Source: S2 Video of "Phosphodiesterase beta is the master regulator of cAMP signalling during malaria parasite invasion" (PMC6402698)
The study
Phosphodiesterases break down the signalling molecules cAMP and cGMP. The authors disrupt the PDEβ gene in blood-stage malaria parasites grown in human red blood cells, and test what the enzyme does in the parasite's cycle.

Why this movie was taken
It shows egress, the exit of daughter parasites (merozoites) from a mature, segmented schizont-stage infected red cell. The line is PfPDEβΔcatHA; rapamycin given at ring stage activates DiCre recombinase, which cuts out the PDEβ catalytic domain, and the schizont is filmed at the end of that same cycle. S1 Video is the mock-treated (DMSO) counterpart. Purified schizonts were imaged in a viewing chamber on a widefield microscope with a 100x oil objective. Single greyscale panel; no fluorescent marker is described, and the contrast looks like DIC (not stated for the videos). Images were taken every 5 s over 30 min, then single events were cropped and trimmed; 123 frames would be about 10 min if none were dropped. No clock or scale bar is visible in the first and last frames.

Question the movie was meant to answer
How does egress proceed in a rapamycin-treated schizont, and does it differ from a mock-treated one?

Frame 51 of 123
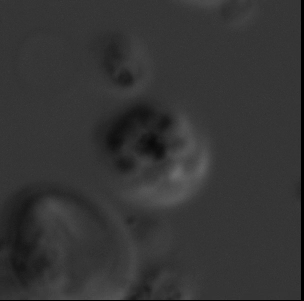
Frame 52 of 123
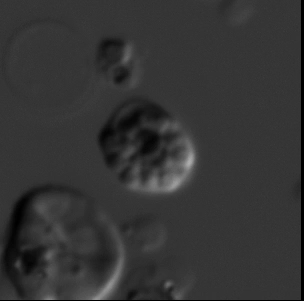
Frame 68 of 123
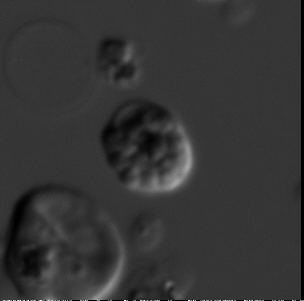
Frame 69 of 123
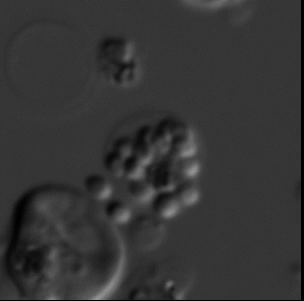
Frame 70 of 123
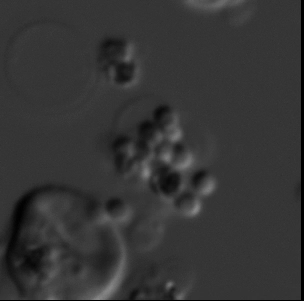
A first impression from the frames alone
Merozoites stay locked in place and the cell keeps its contrast until the last frame before a one-step opening. Seen: in steady focus from frame 52 to 68 the merozoites and haemozoin keep their places, and the cell keeps its DIC-like shading. By frame 69 the merozoites are rounded and separate, with some already clear of the group. Known: the vacuole usually breaks minutes before the host membrane, and in DIC the break shows as lost contrast and mobile merozoites. Inference: either the vacuole broke less than about 5 s before the host cell, or an early break left the merozoites immobile because they were packed or glued together. A shortened gap between the two ruptures would be a plausible effect of excess cGMP after PDEβ loss. One cell cannot show that, and a dropped frame is possible.

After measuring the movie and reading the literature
Parasites sit still until the cell bursts
In this enzyme-disrupted cell the daughter parasites keep their places until one 5-second frame before they burst out, but one of the two untreated cells that can be scored does the same, so the abruptness cannot be credited to the missing enzyme.

What cannot be tested comes first. None of these movies carries a membrane marker, so nobody can see when the vacuole around the merozoites broke. Four cells cannot measure an average treatment effect, and S2's timestamps are missing.

What is seen: in this one rapamycin-treated cell the merozoites and pigment hold their places from the refocus at frame 52 until frame 68. Each frame correlates 0.97-0.99 with the one before, and frame 68 still matches frame 60 at 0.92; the slight slippage is shared by a neighbour cell. At frame 69 the match falls to 0.24-0.35 while the neighbour stays at 0.84. Shading does not fade beforehand. By 69 merozoites are round and some are outside. The observation holds, for about 80 s in focus.

The same-assay mock cell, S1, differs. Its merozoites rearrange for roughly 25-35 s before scattering, with neighbour cells mostly steady. That pair alone would favour a shortened gap after PDEβ loss.

The invasion movies argue against it. Mock S4, filmed with a running clock, stays at 0.99-1.00 for over 20 s, opens between decoded frames about 1 s apart and is scattered a second later. So abrupt exit does not need PDEβ loss. Rapamycin-treated S6 shows merozoites rearranging in a confined cluster for about 37 s before dispersing. S6 is weaker evidence: its clock starts at zero and Methods describe invasion filming as following rupture, so it may already have been open. The count is 2 of 4 cells abrupt, 1 of 2 in each treatment; without S6, 1 of 1 treated and 1 of 2 mock. S3 and S5 start too late; S7 was not opened.

The suggested cause is weak. In the paper cGMP is not significantly changed while cAMP rises about threefold (Fig 4F), and SERA5 release and schizont decline are unaffected. The authors report no egress effect; I found no measurement of the interval between ruptures.

The appearance is covered in print: vacuole rupture before or simultaneous with host opening (second-hand), shortly before in many cells, and host poration 1-11 s before exit.

Inference, about 85%: an ordinary abrupt exit, both membranes probably failing within one sampling interval. Early rupture with tightly packed merozoites remains possible. A PDEβ-dependent shift in the average interval is not excluded (about 5%) and would need many cells with a vacuole marker, an assay already used for another gene.

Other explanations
1. PDEβ loss shortens the gap between ruptures: about 7%. For: the same-assay pair S1/S2 differs in this direction; if S6 is discounted, RAP is 1 of 1 abrupt and mock 1 of 2. Against: mock S4 is equally abrupt; S6 RAP as filmed is gradual; steady-state cGMP unchanged (Fig 4F), which removes the proposed cause but not a route through raised cAMP. 
2. Vacuole broke early but packed or glued merozoites stayed still in S2: about 25% as the mechanism, compatible with the best reading and untested. For: no reporter; tightly packed cell. Against: cell shading is kept to frame 68, whereas vacuole rupture is described as sudden loss of DIC contrast with mobility; merozoites separate at once at 69-71. 
3. Dropped or trimmed frames at 68-69: about 7%. For: clip was trimmed, no timestamps. Against: neighbour cell shows only a small change (0.881 to 0.837); S4 shows the same opening with a running clock. One debris patch does drop at 69 (0.915 to 0.564, back to 0.909 at 70), but it flickers throughout (0.73-0.92), so this is weak evidence either way. 
4. Focus artefact: about 1% at frame 69; true at 52.

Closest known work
Nearest: PMC5500368 (opened, passages): SERA5 null; in 'many cases', hence not stated for all, vacuole rupture shortly precedes erythrocyte rupture in mock and null cells, read in DIC as loss of contrast and mobile merozoites; under E64 poration always coincided with vacuole rupture. Same readout, different gene. 
PMC5612957 (opened, passages): its introduction says earlier work suggested vacuolar rupture before or simultaneous with host-membrane opening. This covers the S2 appearance, but second-hand; I did not open the primary papers. 
PMC3564835 (opened, passages): pre-egress shape change 6.8 ± 0.6 min; calcium spike read as host poration 0.98-10.63 s before egress (not vacuole rupture). 
PMC11731718 (opened, figure-legend passages only): times egress steps with EXP2-mNG in a PP1 mutant; the assay needed, values not read. 
PMC3649973 (opened, passages): zaprinast induces PKG-dependent egress; model has PVM rupture rapidly following; no interval. 
PMC6530879 (opened, passages): ACβ deletion delays egress; interval not in passages read. 
Left as new: only that one PDEβ-disrupted cell shows the abrupt form, which a mock cell also shows.

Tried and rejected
First boxes for S4 and S6 were misplaced and the second pass used a wrong time step; both discarded, valid numbers in a check with clocks from checks. Frame 52 break rejected as refocus. S1 frame 144 coincides with a shift of the attached red cell (-4.1, 5.5 px), so that step may be displacement; rearrangement continues at 145-150, but S1's gradual phase could then be nearer 25-30 s, and its last frames (149-150) may already include opening, since a merozoite bulges out at 150. Half-resolution S2 keeps the pattern (0.98-0.99, then 0.14); S1 was not tested at half resolution, but S6, in the same format as S4, shows rearrangement is detectable there. Not run: membrane reporter, timestamps, S7, larger cell counts (not available or limit reached).

